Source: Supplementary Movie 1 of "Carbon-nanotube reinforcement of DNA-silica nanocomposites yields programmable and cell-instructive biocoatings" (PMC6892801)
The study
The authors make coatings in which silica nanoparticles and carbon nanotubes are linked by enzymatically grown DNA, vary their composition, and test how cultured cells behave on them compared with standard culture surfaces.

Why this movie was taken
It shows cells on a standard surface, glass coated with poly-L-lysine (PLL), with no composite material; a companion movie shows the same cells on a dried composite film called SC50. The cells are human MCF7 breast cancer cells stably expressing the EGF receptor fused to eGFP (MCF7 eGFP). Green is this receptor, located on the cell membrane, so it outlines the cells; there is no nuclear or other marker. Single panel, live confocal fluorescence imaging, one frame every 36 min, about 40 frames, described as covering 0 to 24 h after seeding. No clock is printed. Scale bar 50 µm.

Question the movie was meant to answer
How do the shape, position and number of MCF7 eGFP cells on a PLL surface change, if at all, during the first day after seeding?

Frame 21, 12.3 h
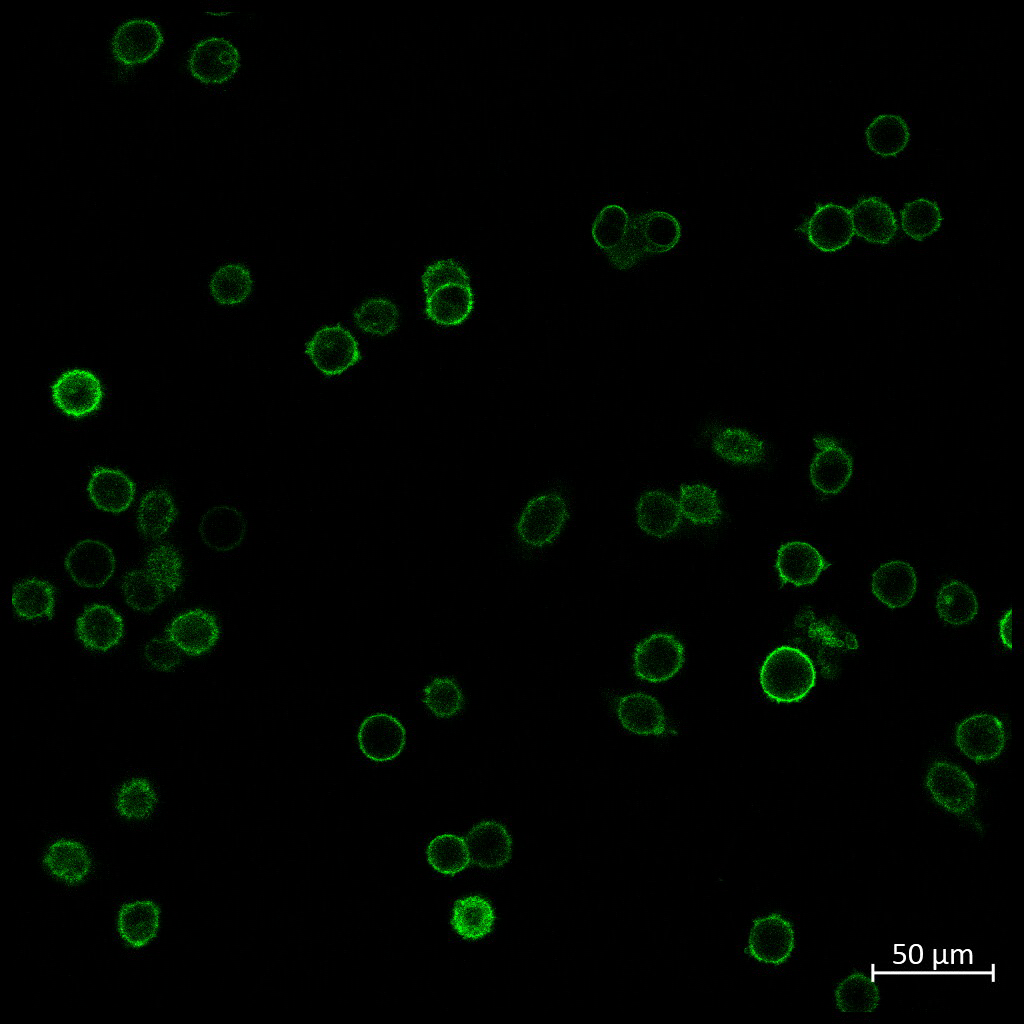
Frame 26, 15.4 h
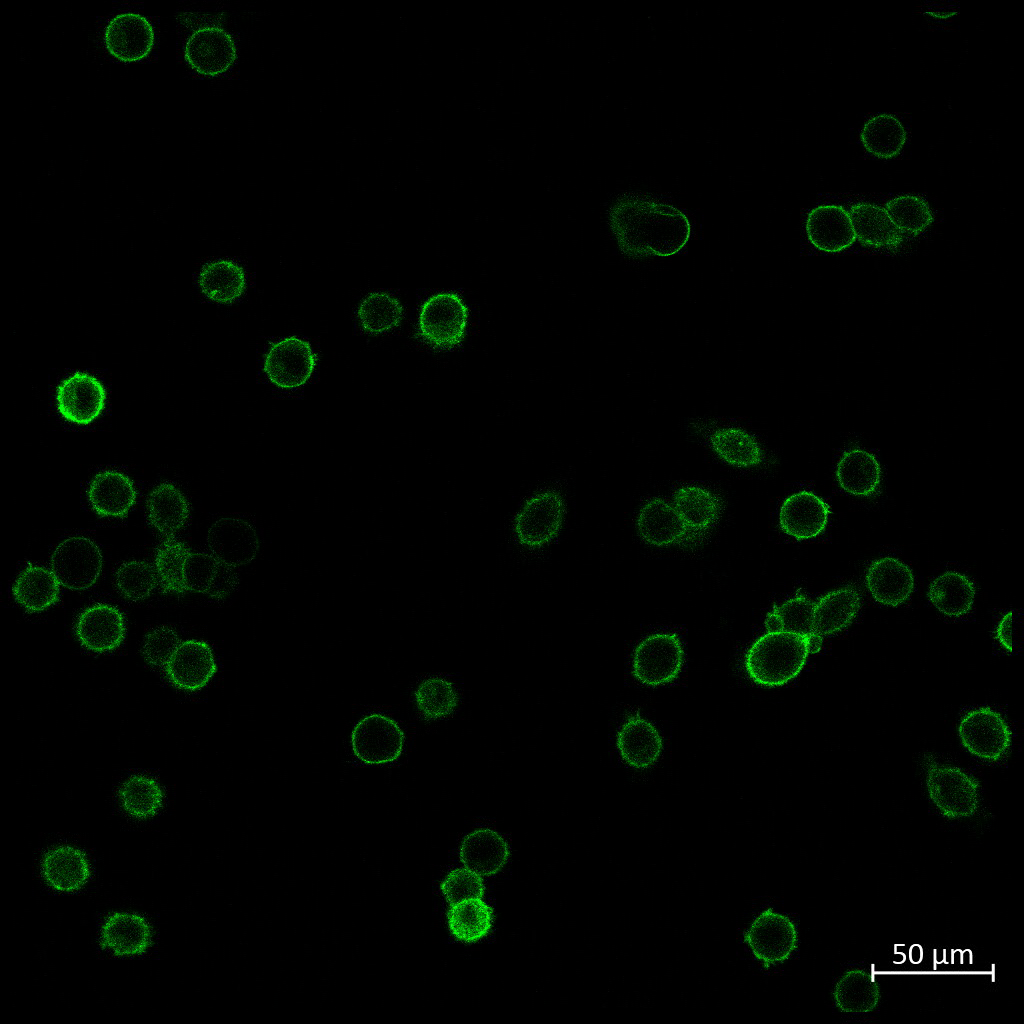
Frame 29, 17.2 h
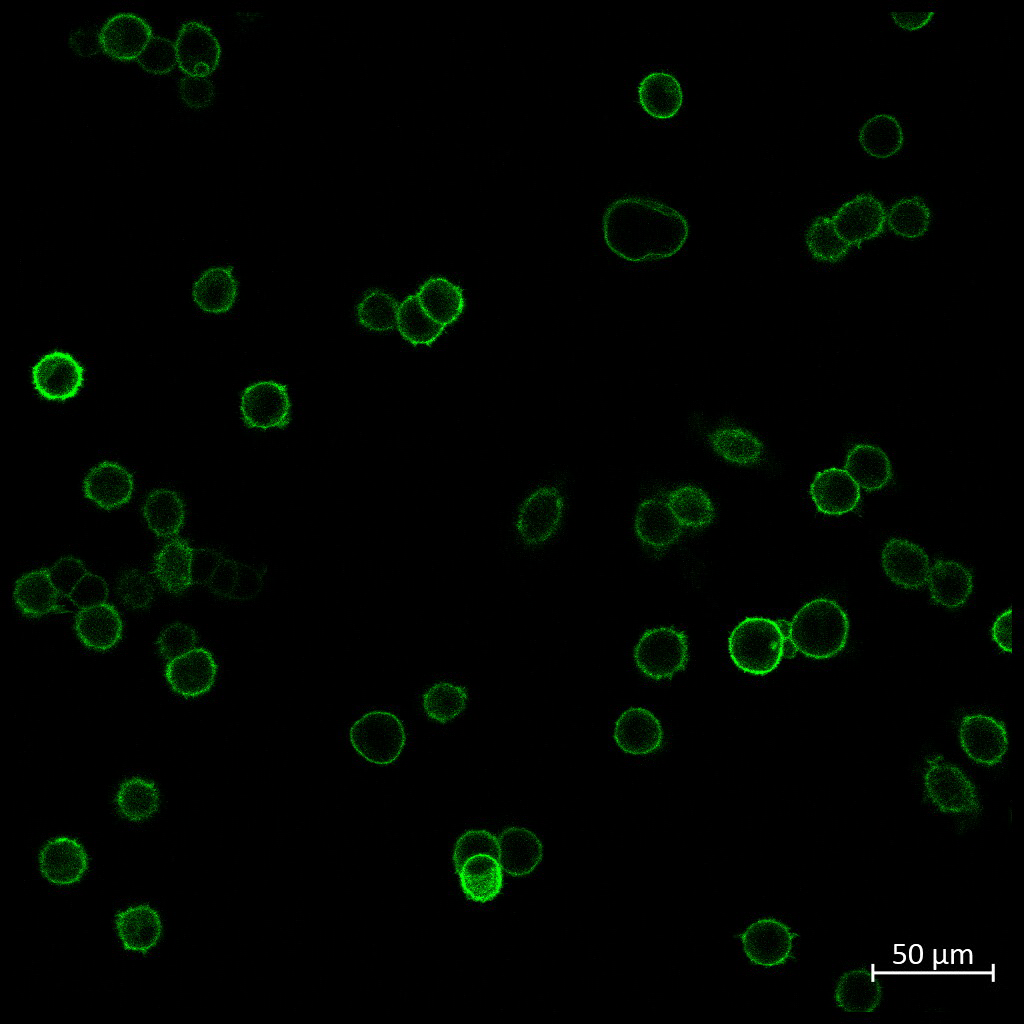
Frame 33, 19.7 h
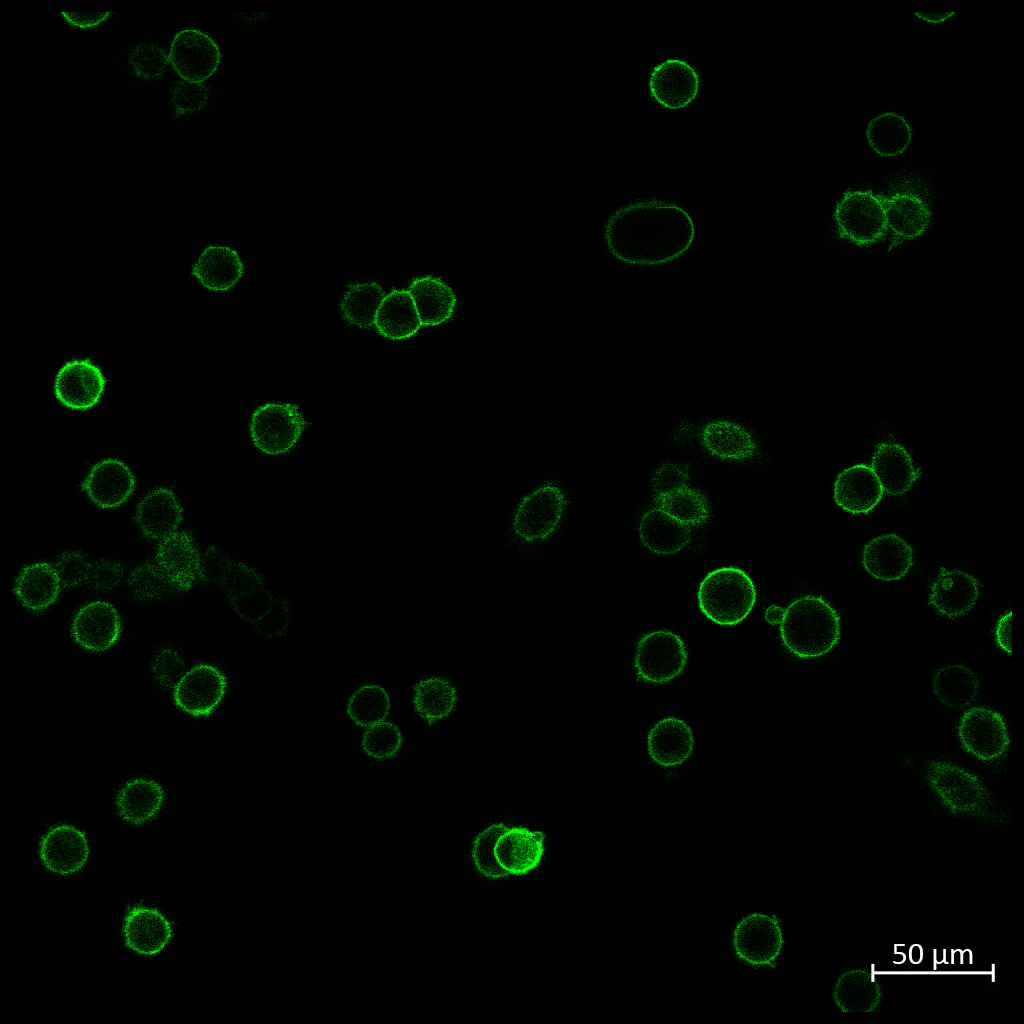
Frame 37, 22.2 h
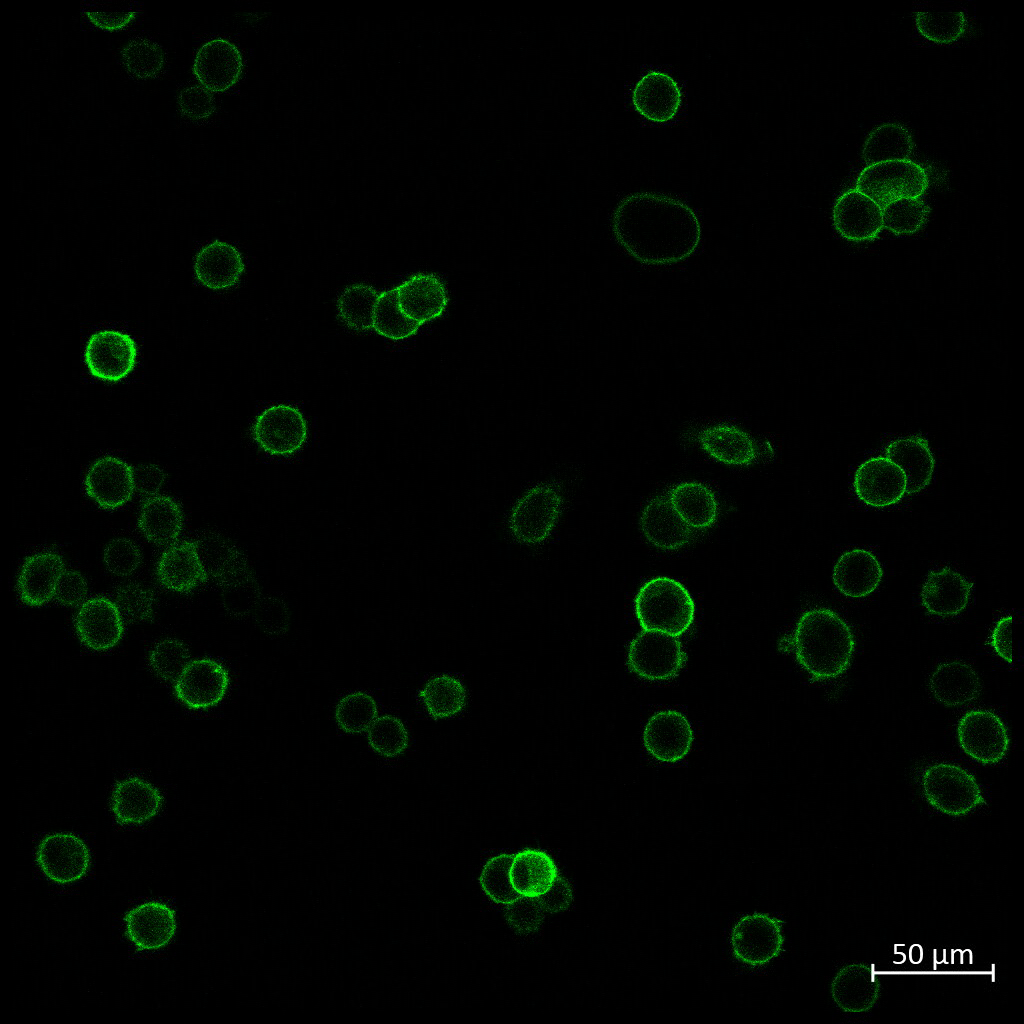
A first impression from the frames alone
A cell fixed in place for 15 h is displaced by tens of micrometres as soon as a neighbour contacts it. Frames: the bright cell stays within a few µm of its starting place from 0 to 15.4 h. Between 14.8 and 15.4 h one member of the pair above moves down about 10 µm and touches it. The bright cell then rides onto this neighbour and shifts roughly 30-40 µm up and right by 18.5-19.1 h, staying attached. Nearby solitary cells show no such shift. Inference: cadherin-mediated pulling, or contact-induced contractility, may overcome electrostatic attachment to polylysine, so a new contact can mobilize an anchored cell. The bright cell may instead have started moving by itself.

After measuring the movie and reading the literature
Parked cancer cell moves off with its neighbour
One round cancer cell that had stayed in one spot for about 15 hours was bumped by a roaming neighbour and then moved about 40 µm along with it, but six of seven comparable bumps in the same film moved the bumped cell hardly at all, so this is a single event and not a shown rule.

The boldest claim that survives is small: in one cell, once, long stillness ended within 1-3 frames of first contact. The test for anything wider came out against it. Of seven contacts made by an established neighbour onto a stationary isolated cell, one produced a large shift (41 µm) and six produced 1.9-6.1 µm; the median does not differ from controls (p 0.31). An apparent effect across all eleven raw contacts (6.1 versus 3.0 µm) vanished when newborn or newly visible neighbours were removed.

The event itself is real. A bright round MCF7 cell on polylysine stayed within 3.3 µm of its mean position for 25 frames, about 15 h. Its future neighbour and that cell's partner moved about 3 µm per frame and tended to move together. The gap narrowed over hours, reached 7 µm at frame 20 without effect, and closed at frame 26 when the neighbour jumped about 12 µm. The bright cell was then 4 µm away at frame 27, 17 at frame 29, 44 at frame 31, and finally 29. The field did not drift.

What moved was a group. Over frames 27-31 bright cell, neighbour and third cell went up-right by about 43, 29 and 23 µm; the bright cell swung round the neighbour and their outlines overlapped to the end. The simplest reading is a roaming pair that stuck to a weakly attached sphere. The paper's own staining shows poorly formed focal adhesions on polylysine. Against simple towing, step correlation after contact is only 0.32. Self-started motion, or rounding and division of the third cell, remain possible. Pulling, carriage, cadherin and contractility are untested and cannot be tested in one plane every 36 minutes.

Contact is not sufficient: another cell touched by a large mobile cell stays within 6.2 µm to the end, and the upper cell of a touching pair on SC50 stays within 3.4 µm.

The paper uses this movie only to call cells on PLL less agile than on SC50, and the figures viewed contain no contact analysis. The nearest opened paper shows sticky neighbours enhancing motion and rotating doublets in breast cancer cells. What remains is one anecdote of timing.

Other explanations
(a) The bright cell began moving by itself and the timing is chance or a shared cause: about 20%. For: it moved farther than its neighbour (43 vs 29 µm); contact has no general effect; other cells roam this far. Against: 25 quiet frames, then motion within 1-3 frames of first contact.
(b) Rounding or lifting of the third cell before division mobilised the group: about 10%. For: its ring grows, it leaves focus at frame 32, and two small dim cells appear beside the group by frame 37. Identity across the out-of-focus gap is not established.
(c) The bright cell was lifted onto its neighbour and carried: a sub-form of the best explanation, not separable without z.
(d) Specific cadherin pulling or contact-triggered contractility overcoming PLL attachment: about 10%; untested. Against contact being sufficient: 6 of 7 established-neighbour contacts moved 6.1 µm or less; another cell, at (654,661), touched by a large mobile cell from frame 34, is 0.9-3.0 µm from its place through frame 38, 4.1 at f39 and 6.2 at f40; the movie 2 pair holds still.
(e) Drift, splice or tracking swap: under 1%.

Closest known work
Nearest opened: PMC8491951 (passages): MDA-MB-231 breast cancer cells are more diffusive and persistent with sticky neighbours; doublets, formed by division or random encounter, rotate and stay together while migrating; self-propulsion plus cell-cell adhesion suffices in simulation. Same: contact and adhesion enhance movement and rotation. Differs: crawling MDA-MB-231 rather than round MCF7 on PLL, and no contact-timed onset of motion in a parked cell in the passages read. What is left as new: one cell whose motion began just after first contact.
PMC2775934 (opened, passages): MCF-7 on fibronectin go through adhesion-dissociation cycles; cathepsin G makes contacts last via E-cadherin and cells condense stepwise. Differs in drug, substrate, and in reporting contact inhibition of movement.
PMC5828067 (opened, passages): MCF7 cluster into an aggregate within 5 h when substrate adhesion is prevented; no contact-timed tracking in the passages read.
PMC4361886 (search result only): modelled inelastic collisions lead to collective migration.
PMC5988567 (search result only): cell-matrix adhesions are disassembled at collision in neural crest, via N-cadherin.

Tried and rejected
Threshold-and-watershed segmentation merged overlapping cells; a ring filter replaced it. The first controls excluded windows with future contact, which favours the hypothesis, so they were redone. All 11 raw contacts gave median 6.1 vs 3.0 µm, p 0.007 (0.005-0.03 over four window choices). Four of the 11 have a neighbour that is new or seen for only 2 frames, one a clear division, others small or newly in-focus cells; without them the excess vanishes (p 0.31). With seven events the test has little power to exclude a small effect. Isolated cells that moved 8-10 µm without contact exist. Movie 2: the lower cell of the pair tracked poorly (correlation down to 0.08), so only the upper cell's figure is used. My first draft gave 9 µm for the (654,661) cell at frame 40 and said the bright cell's step often led; the first is corrected to 6.2 µm and the second withdrawn.

